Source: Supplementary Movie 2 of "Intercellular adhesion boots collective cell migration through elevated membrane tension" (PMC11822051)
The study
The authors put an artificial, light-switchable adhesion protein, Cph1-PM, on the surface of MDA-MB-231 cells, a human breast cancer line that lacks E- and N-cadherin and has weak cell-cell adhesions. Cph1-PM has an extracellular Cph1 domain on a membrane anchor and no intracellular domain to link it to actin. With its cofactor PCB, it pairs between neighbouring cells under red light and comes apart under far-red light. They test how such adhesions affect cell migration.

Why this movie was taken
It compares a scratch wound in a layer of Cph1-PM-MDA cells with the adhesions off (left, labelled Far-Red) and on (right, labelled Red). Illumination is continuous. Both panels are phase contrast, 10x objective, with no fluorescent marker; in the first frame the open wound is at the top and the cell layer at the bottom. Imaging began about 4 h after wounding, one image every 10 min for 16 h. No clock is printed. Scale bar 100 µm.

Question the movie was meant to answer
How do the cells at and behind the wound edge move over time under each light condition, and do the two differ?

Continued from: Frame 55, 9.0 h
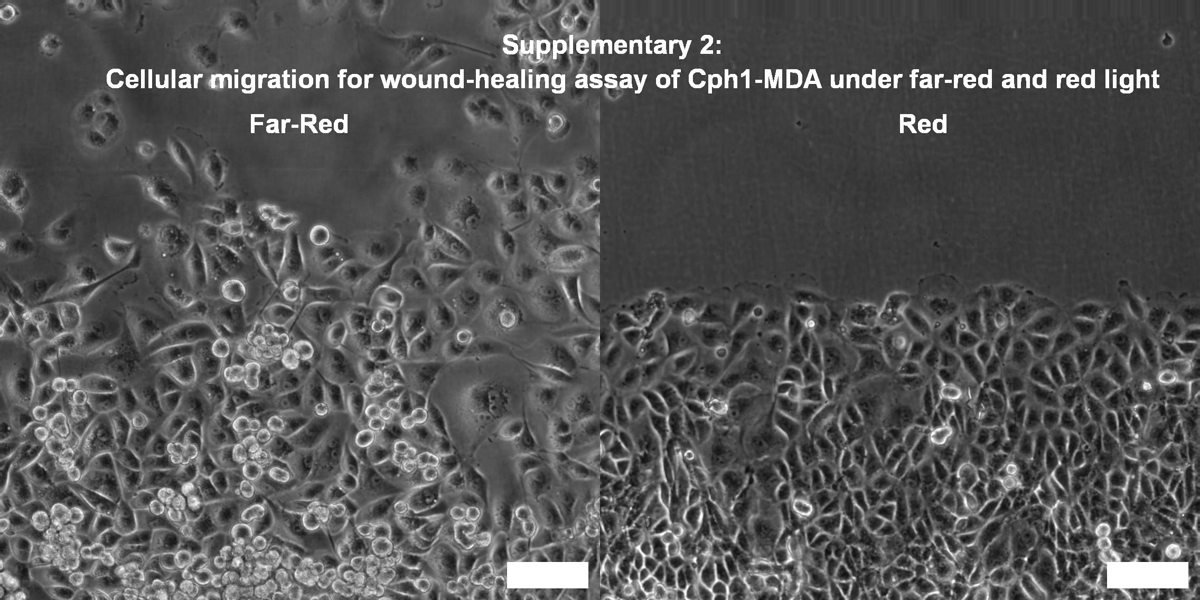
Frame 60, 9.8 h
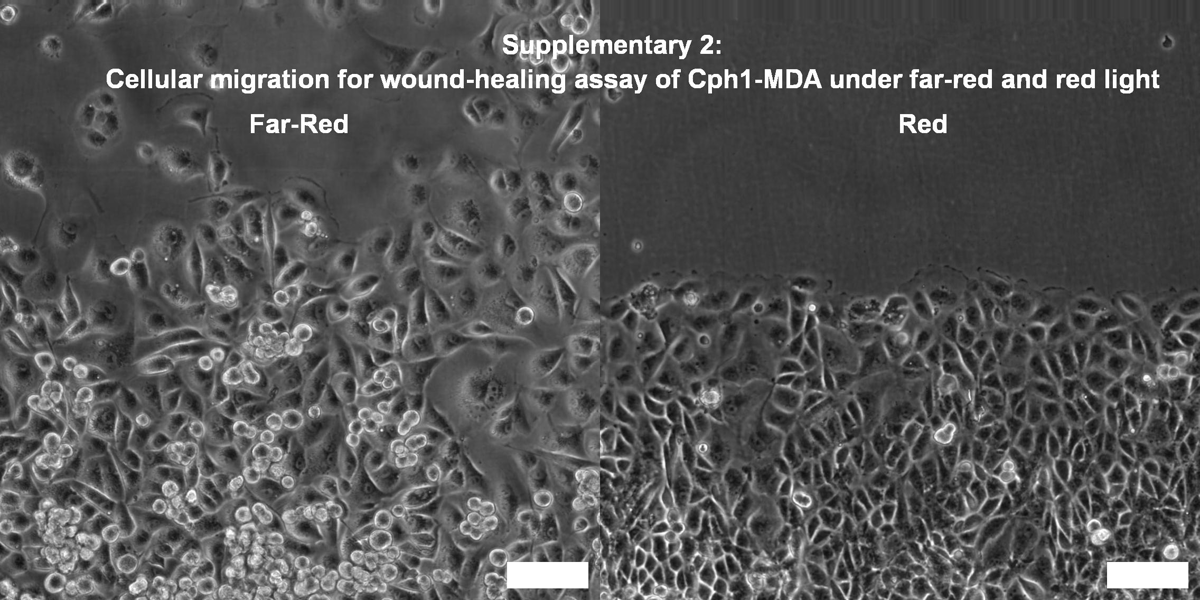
Under far-red, a cell that had been stretched toward the wound finally releases its rear. The long straight process at the far left shortens as its cell body slides forward roughly 80-100 µm along it, rounding up by 9.8 h beside the formerly lone wound cell, which had met the process's tip. Forward traction with rear release would explain this; a pull from that neighbour is also possible, though the two may only be touching. Elsewhere a wound cell fans out a broad lamella and climbs about 50 µm away from its companion, stretching a thin link between them.

The cell that rounded near the large clump splits into smaller bodies by 9.8 h, supporting mitosis at just under an hour. A second round front cell elongates by 9.5 h and becomes irregular, then a small doublet, probably also dividing.

Under red, the margin gains only about 5-15 µm behind low lamellae, and no cell leaves. A round cell appears abruptly in the open wound at 9.8 h, more likely settling from the medium than escaping.

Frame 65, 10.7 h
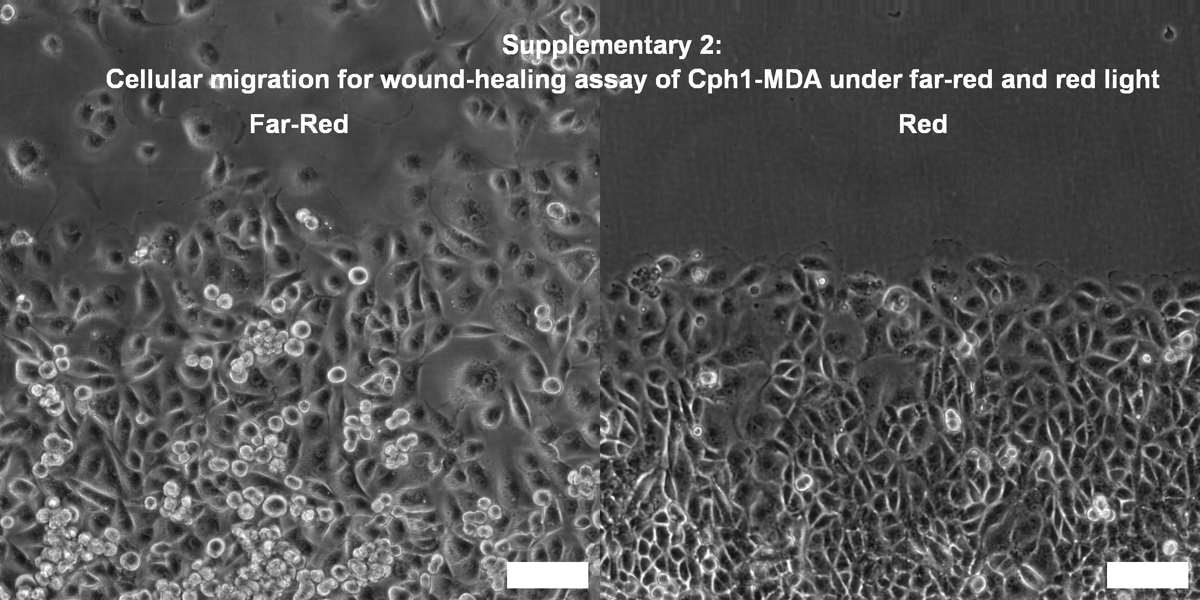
Under far-red, division shapes the front as much as crawling does, and rounding briefly takes cells out of migration. The cell that slid along the straight process is fully round by 10.0 h, holds its place, then turns irregular and blebbing at 10.7 h, probably in cytokinesis. Its earlier slide may therefore have been partly mitotic retraction, not only the forward traction I favoured. A round cell near the giant flat cell blebs by 10.2 h and becomes a doublet by 10.5 h, while another edge cell rounds up by 10.5 h. The daughters near the large clump are still round 30 minutes or more after separating clearly. Meanwhile one edge cell crawls about 30 µm ahead of its neighbours.

Under red, the whole field jumps about 13 µm toward the wound at 10.7 h; without that jump, the margin gains only about 10-12 µm, unbroken. Cells within about 100 µm of it keep moving toward the wound at about 12 µm per hour, and cells 190-300 µm back at about 7. The rear therefore does follow the front, more slowly with depth, through Cph1-PM coupling or crowding pressure. The recently settled round cell slides about 70 µm along the wound to the margin without visible lamellae, probably passively, further arguing against escape.

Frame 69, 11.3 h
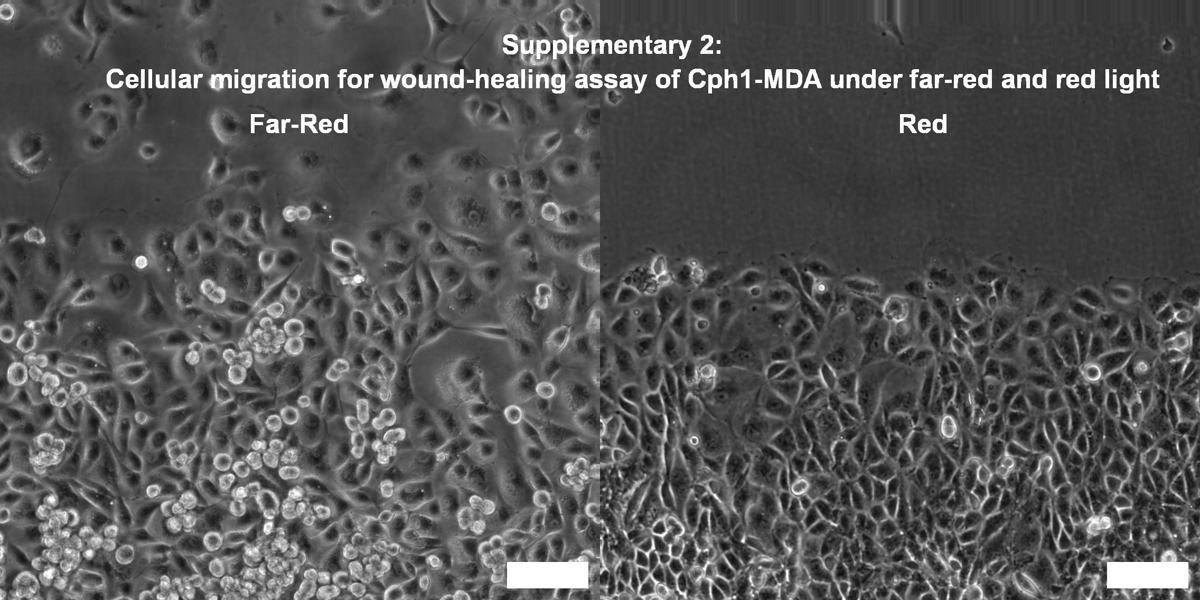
Under far-red, divisions at the front do not all go smoothly. The blebbing far-left cell draws into a compact, very bright body by 10.8-11.0 h and is a single small sphere at 11.3 h, without spreading daughters; apoptosis and two daughters lying one above the other would both look like this. The two daughters beside the large clump, clearly separate spheres until 11.2 h, press broadly together at 11.3 h instead of spreading apart. Other cells still seem to enter mitosis: a spindle-shaped cell beside the giant flat cell rounds up by 11.2 h. An edge cell that was round at 10.7 h becomes irregular at 11.3 h; division and death both remain possible. The small front doublet stays round and bright, so its survival is uncertain.

Under red, the field jumps back away from the wound by 10.8 h; allowing for that, the margin gains about 10-15 µm, with no cell leaving. Another cell rounds up within the layer by 11.3 h. Cells near the margin keep moving toward the wound at about 14 µm per hour and those 190-300 µm back at about 8, so followers are still on the move.

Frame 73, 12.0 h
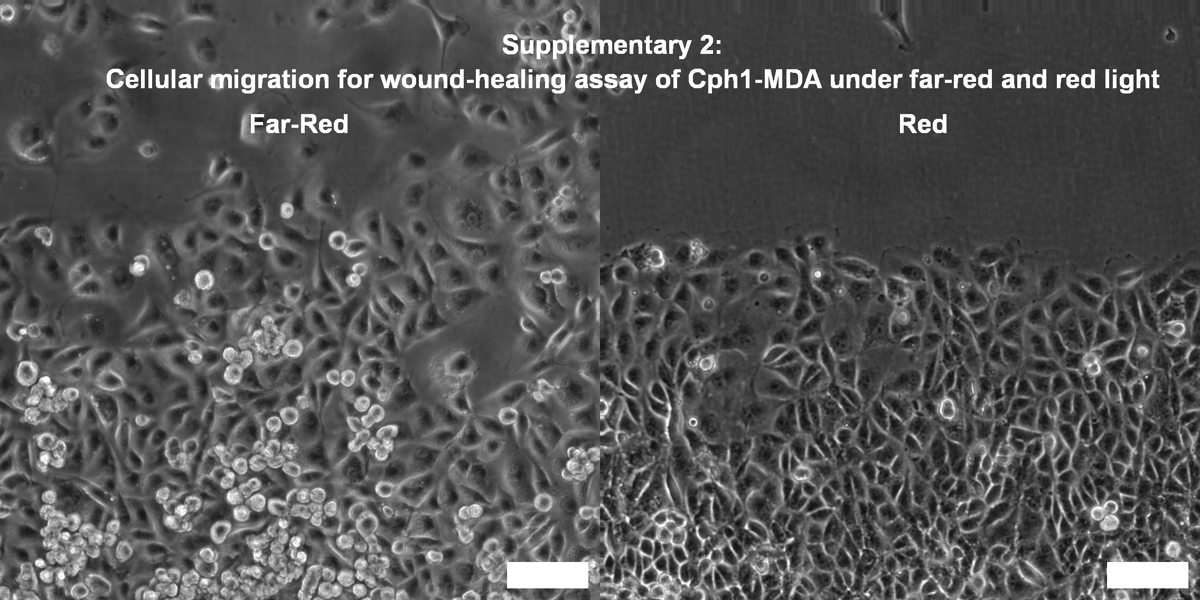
Under far-red, cells that seemed to be dying turn out to be dividing, and one division appears to undo itself. The compact far-left sphere opens into two overlapping bodies by 11.5-11.7 h, so it was probably daughters lying one over the other. A round cell near the far-right part of the front becomes two bodies at 11.5 h, blebs heavily at 11.7 h and calms to two smaller round bodies by 12.0 h, again cytokinesis more than apoptosis. Beside the large clump, two daughters about 19 µm wide become a single sphere about 24 µm wide by 11.5 h. That is the size expected if their volumes add, so the cleavage most likely regressed and the sisters re-fused; loss of one partner would have left a smaller sphere. An edge cell nearby rounds up by 11.7 h, perhaps for mitosis. The spindle-shaped cell bordering the giant flat cell retracts by about 11.7 h, and the giant cell's edge extends into the vacated space. Weakly held neighbours can thus exchange territory within minutes.

Under red, the field shifts toward the wound at 12.0 h; allowing for that, the margin gains about 15 µm, unbroken. A round cell inside the layer becomes a doublet by 11.7-11.8 h, again division in place. Cells 190-300 µm back still move forward at about 6-7 µm per hour after the shift is removed, so the rear does follow.

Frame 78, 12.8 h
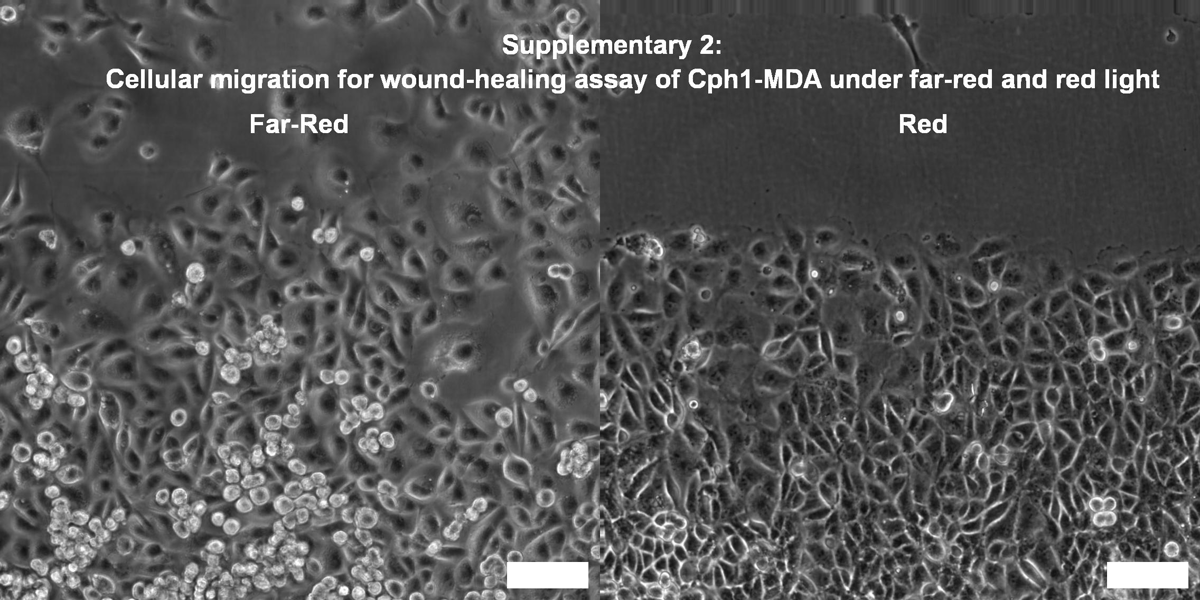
Under far-red, cells keep dividing within and at the front, while net advance is small. A round cell at the edge elongates by 12.2 h, blebs vigorously at 12.3-12.5 h, then resolves into two smooth bodies by 12.7 h, as does one at the left edge of the layer. The far-right pair that blebbed earlier flattens into two parallel spindles by 12.5-12.8 h, confirming that both daughters live. Strong blebbing can thus accompany cytokinesis, so blebs alone do not show apoptosis; in other cultured cells, blebs form at the poles of normally dividing cells (PMC8065111). Another cell rounds up by 12.5 h behind the front, perhaps entering mitosis. A spindle-shaped cell enters from the side by 12.7 h, again adding to the wound as an individual.

Under red, the margin gains roughly 10-15 µm and stays unbroken. Bright cells behind it move forward by about 5-15 µm, less at depth, while debris in the wound holds nearly still. That supports followers moving with the front, by Cph1-PM coupling or crowding. A tapered cell on the far side of the wound reaches further into view, suggesting that red light does not prevent crawling by a cell without neighbours.

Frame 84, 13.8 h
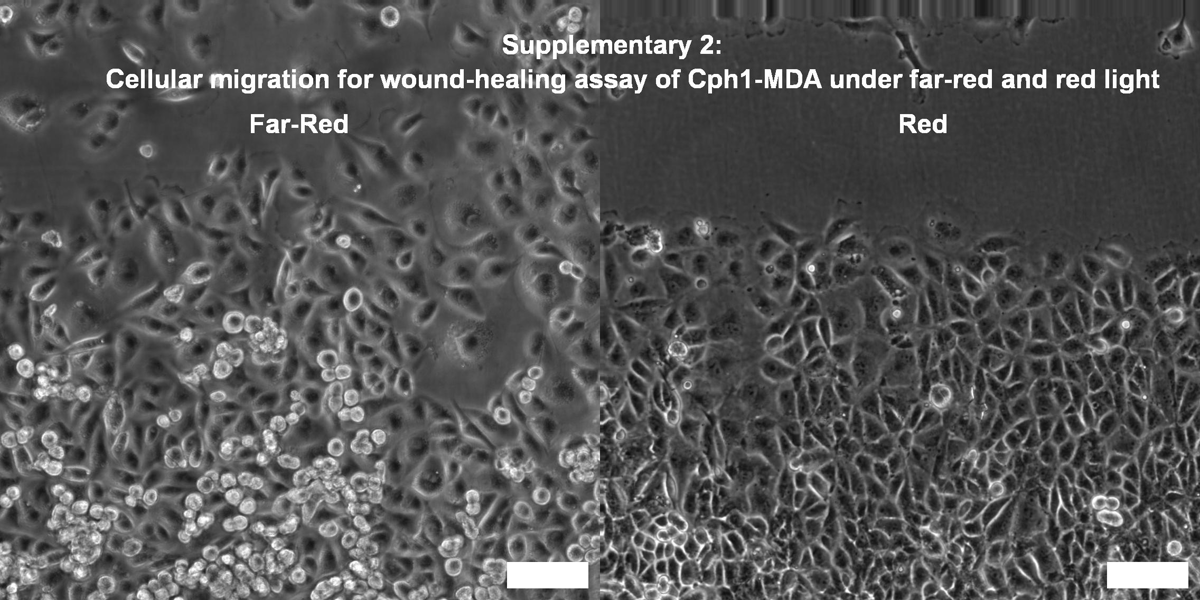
Under far-red, cells keep cycling through rounding and respreading behind a slowly advancing, ragged front. The two far-left bodies that came from one blebbing cell flatten into two adjacent spread cells by 13.3-13.5 h, settling that they were daughters. Within the layer, one round cell blebs sharply at 13.2 h, then resolves into a small pair by 13.5-13.7 h, again linking blebbing with cytokinesis. The single sphere left when two sisters merged beside the large clump elongates from 13.5 h and starts to flatten as one cell, as expected after failed cytokinesis. Another cell beside the large clump rounds up by 13.3 h and one nearer the front by 13.8 h, perhaps entering mitosis. Edge cells are now more spindle-shaped and point in different directions, as expected of weakly coupled crawling.

Under red, the margin gains roughly 10-15 µm. Its edge cells extend longer tapered lamellae yet keep their rear contacts, so they still pull but do not leave. The opposite margin also advances into view, too far for the slow field drift to account for.

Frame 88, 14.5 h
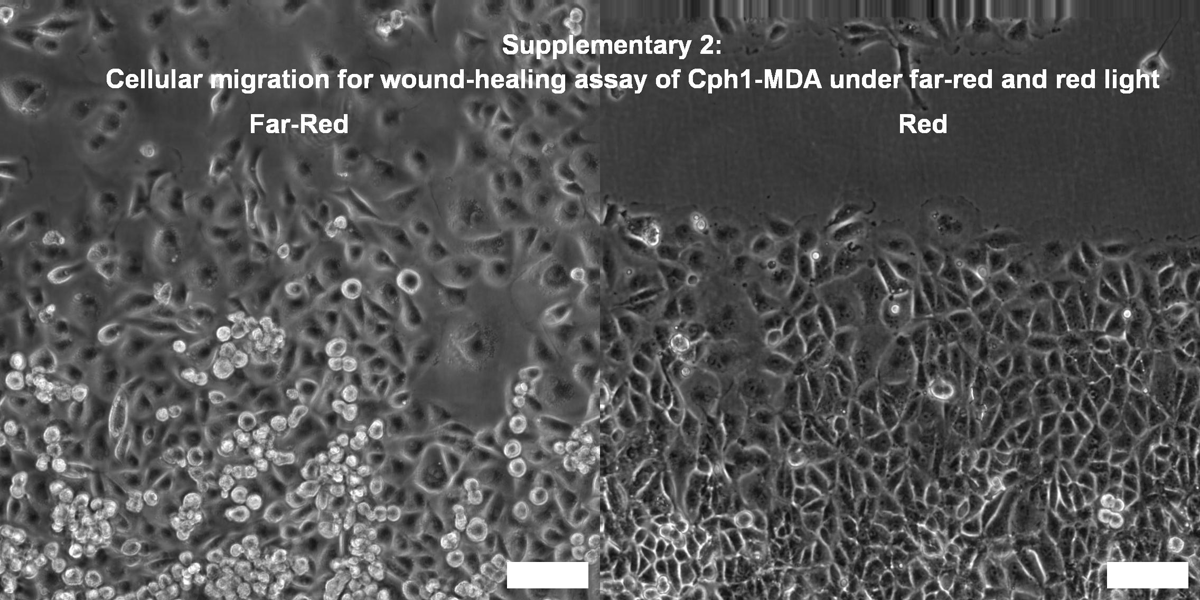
Under far-red, cells keep changing shape and place individually, and adherent cells readily regain their spread form. The cell near the front that began elongating at 13.5 h is flat by 14.0-14.2 h as one broad cell with no sister beside it. Because it came from two merged daughters, it is probably a binucleate product of failed cytokinesis, though its nuclei cannot be counted here; such failures could be one source of this layer's giant flat cells. Below it, a stretched spindle cell draws in its tail and shortens to a teardrop by 14.5 h, probably rear release, while several neighbours lie alongside one another as parallel spindles, a local alignment that needs no strong adhesion. A round wound cell becomes a doublet at 14.3 h and then irregular, so division or death remains possible. Phase-bright spheres rearrange within 10 minutes, again too fast for crawling.

Under red, the margin gains only about 10 µm, unbroken. One round cell within it broadens into a two-lobed shape, probably dividing in place. On the opposite side, a tapered cell and another with free space crawl roughly 20-40 µm into the wound, strengthening the case that red light itself does not block motility.

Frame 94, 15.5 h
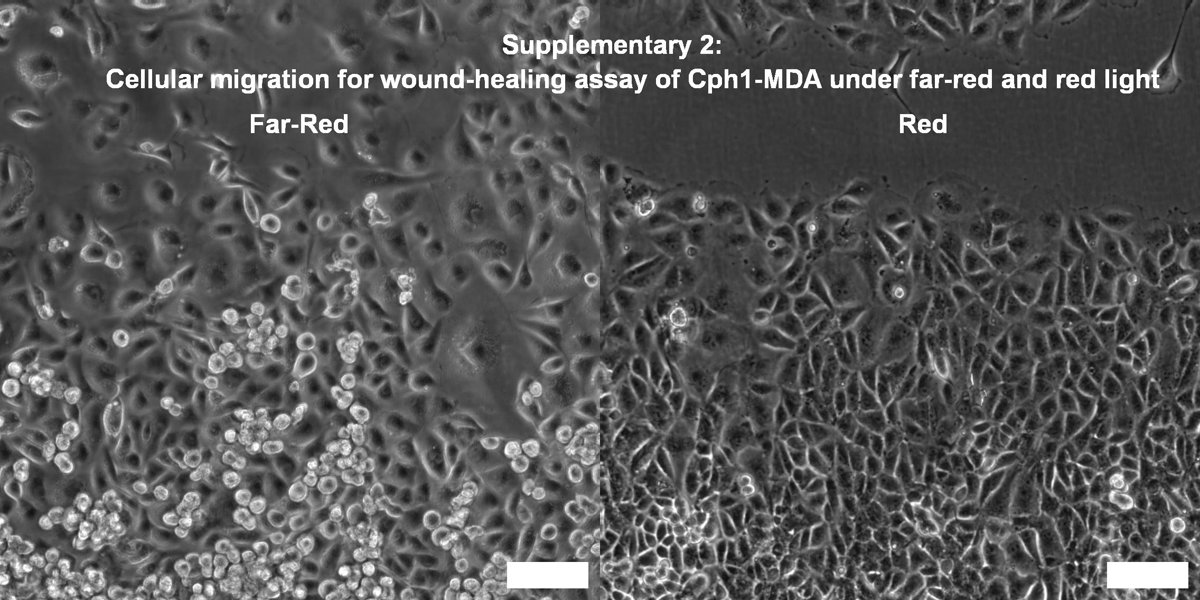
Under far-red, rounding takes more cells out of migration just behind the front. Two cells there round up: a spindle by 15.0 h and a teardrop-shaped one by 15.2 h. The teardrop is apparently the cell whose tail retraction I read as rear release; it was more likely starting to round, perhaps for mitosis. A cell nearer the wound is round by 14.7 h, then irregular and lobed by 15.3-15.5 h. Two round cells behind it bleb abruptly at about 15.3 h, and one looks like a string of fragments by 15.5 h; cytokinesis or apoptosis remains possible. The giant cell narrows while tapered neighbours point toward it, so territory is still changing hands.

Under red, the sudden jump at 15.5 h is a field shift of about 20 µm that cancels the slow drift of the preceding hours; relative to the substrate, the margin gains about 15 µm, unbroken. The two-lobed cell flattens back into the layer, consistent with post-division respreading. Opposite, a cell crawls roughly 30-50 µm into the wound, drawing out a long tail. A bare strip persists here, whereas scattered cells now occupy the far-red wound.

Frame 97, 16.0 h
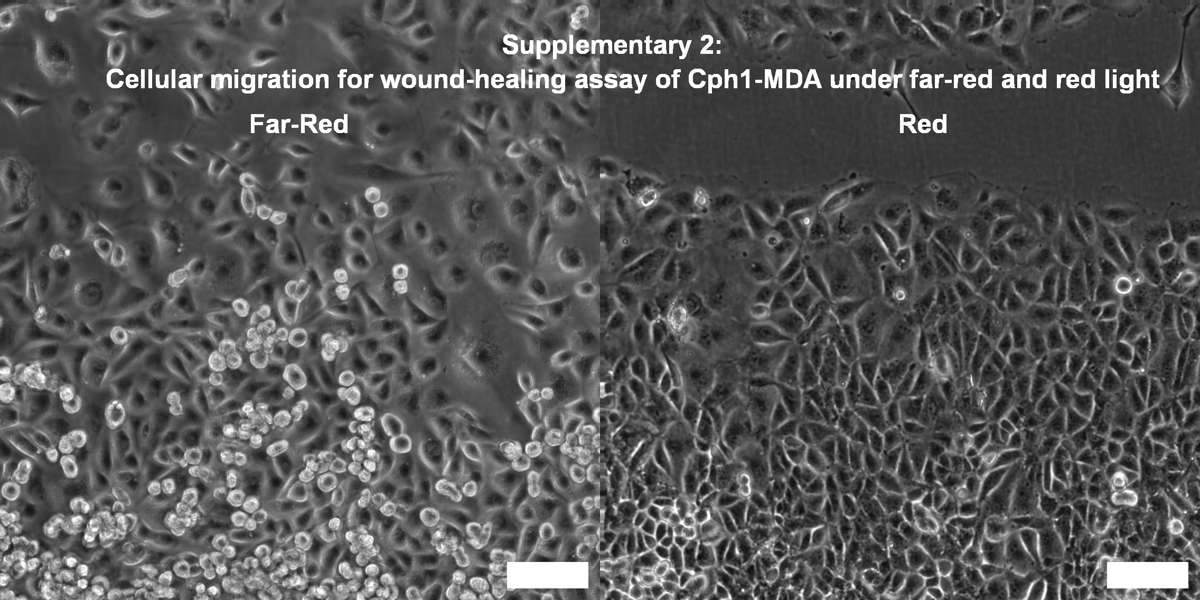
Under far-red, the uncertain blebbing just behind the front now reads mostly as cytokinesis. The cell that looked like a string of fragments resolves into two smooth round cells by 15.8 h, and the lobed cell nearer the wound and another irregular one also become clean pairs. A round front cell passes through the same sequence, blebbing at 15.7 h and paired by 15.8 h. Fragment-like shapes here can therefore be a brief cortical upheaval during division, and these cells were probably not dying. Division adds cells behind a front that barely advances.

Under red, the margin gains only a few µm, unbroken, and one cell in the layer rounds up by 15.8 h, probably for mitosis.

At the end, the far-red layer, the island it absorbed and stray wound cells form a loose, gapped cover over about nine-tenths of the field. The red sheet has moved about 300 µm since imaging began without losing a cell, but still faces bare substrate because it started farther back in an emptier wound. This fits Cph1-PM pairing holding neighbours together without an intracellular actin link, but the denser red layer and cells already in the far-red wound prevent attributing the whole difference to adhesion.

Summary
MDA-MB-231 cells crawl by protruding lamellipodia, pulling on the substrate and releasing their rears. Red-light Cph1-PM pairing adds grip between neighbours but no direct actin link. Under far-red, edge cells leave individually from about 2 h, trail long tails (3.8-5.5 h), turn, and meet and part (4.7-6.3 h). The layer absorbs the island and stray cells by about 8 h, then slows; by 16 h a loose, gapped cover fills most of the wound. Under red, edge cells also extend lamellae, yet none is seen leaving. Measured against debris on the substrate, the unbroken margin advances about 195 µm by 9 h, 250 µm by 12 h and 300 µm by 16 h, slowing from about 25 to 13 µm per hour. Followers move too: in most of the movie, cells within about 100 µm of the margin go at 11-20 µm per hour and cells 190-300 µm back at 4-9. As the layer's area in view more than doubles while deep cells stay packed, cells must enter from behind or divide. Both layers show rounding that resolves into pairs, often after violent blebbing. One far-red pair re-fuses (11.5 h) and spreads as a single cell, probably failed cytokinesis.

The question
Yes, they differ, in both coordination and sustained advance. Red motion is directed: the part of each step pointing into the wound averages 0.84 of its length in the first 4 h and 0.47 in the last 4 h, against 0.55 and 0.25 under far-red. Red cells 100 µm apart still share their deviations from the mean flow (correlation about 0.3), whereas far-red cells do not (about 0). Near the front, both layers start at about 20 µm per hour, but by 12-16 h far-red cells drift at about 5 and red cells still move at about 12. Far-red looks fuller at 16.0 h only because its front began farther forward and resident cells filled part of the wound. Adhesion therefore shows no sign of slowing advance here. The paper's nuclear-tracking movie shows the same contrast, with longer, more parallel tracks under red. With one field each, a denser red layer, and loose cells and a filling wound on the far-red side, this movie alone cannot attribute the difference to Cph1-PM.

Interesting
First, red cells near the margin become larger and more elongated while deep cells stay small (9.0-16.0 h), and speed falls with depth in the same way. Stretch from the front or relief of crowding could unjam the layer; cadherin-bearing MDCK sheets given free space develop a similar gradient (PMC7591531). The gradient is clear, its cause uncertain. Segment and track cells, measure traction, and match starting densities.

Second, phase-bright cells and clusters remain abundant on the far-red layer and scarcer on red throughout. Adhesion might help retain cells in the layer, or far-red might have more dividing, dying or resettled cells. Several that looked apoptotic proved to be dividing, so bright, blebbing bodies cannot be counted as deaths. The difference is clear, but it predates imaging, so confidence in a cause is low. Wash gently, stain for viability and phospho-histone H3, and include light-only controls without PCB.

Third, far-red cells sometimes meet and then head apart (4.7-6.3 h), suggesting contact inhibition of locomotion despite weak adhesion. Confidence is low to moderate, from few encounters. Track isolated pairs under both lights against simulated random turning, then switch light during contact and perturb Eph signalling.

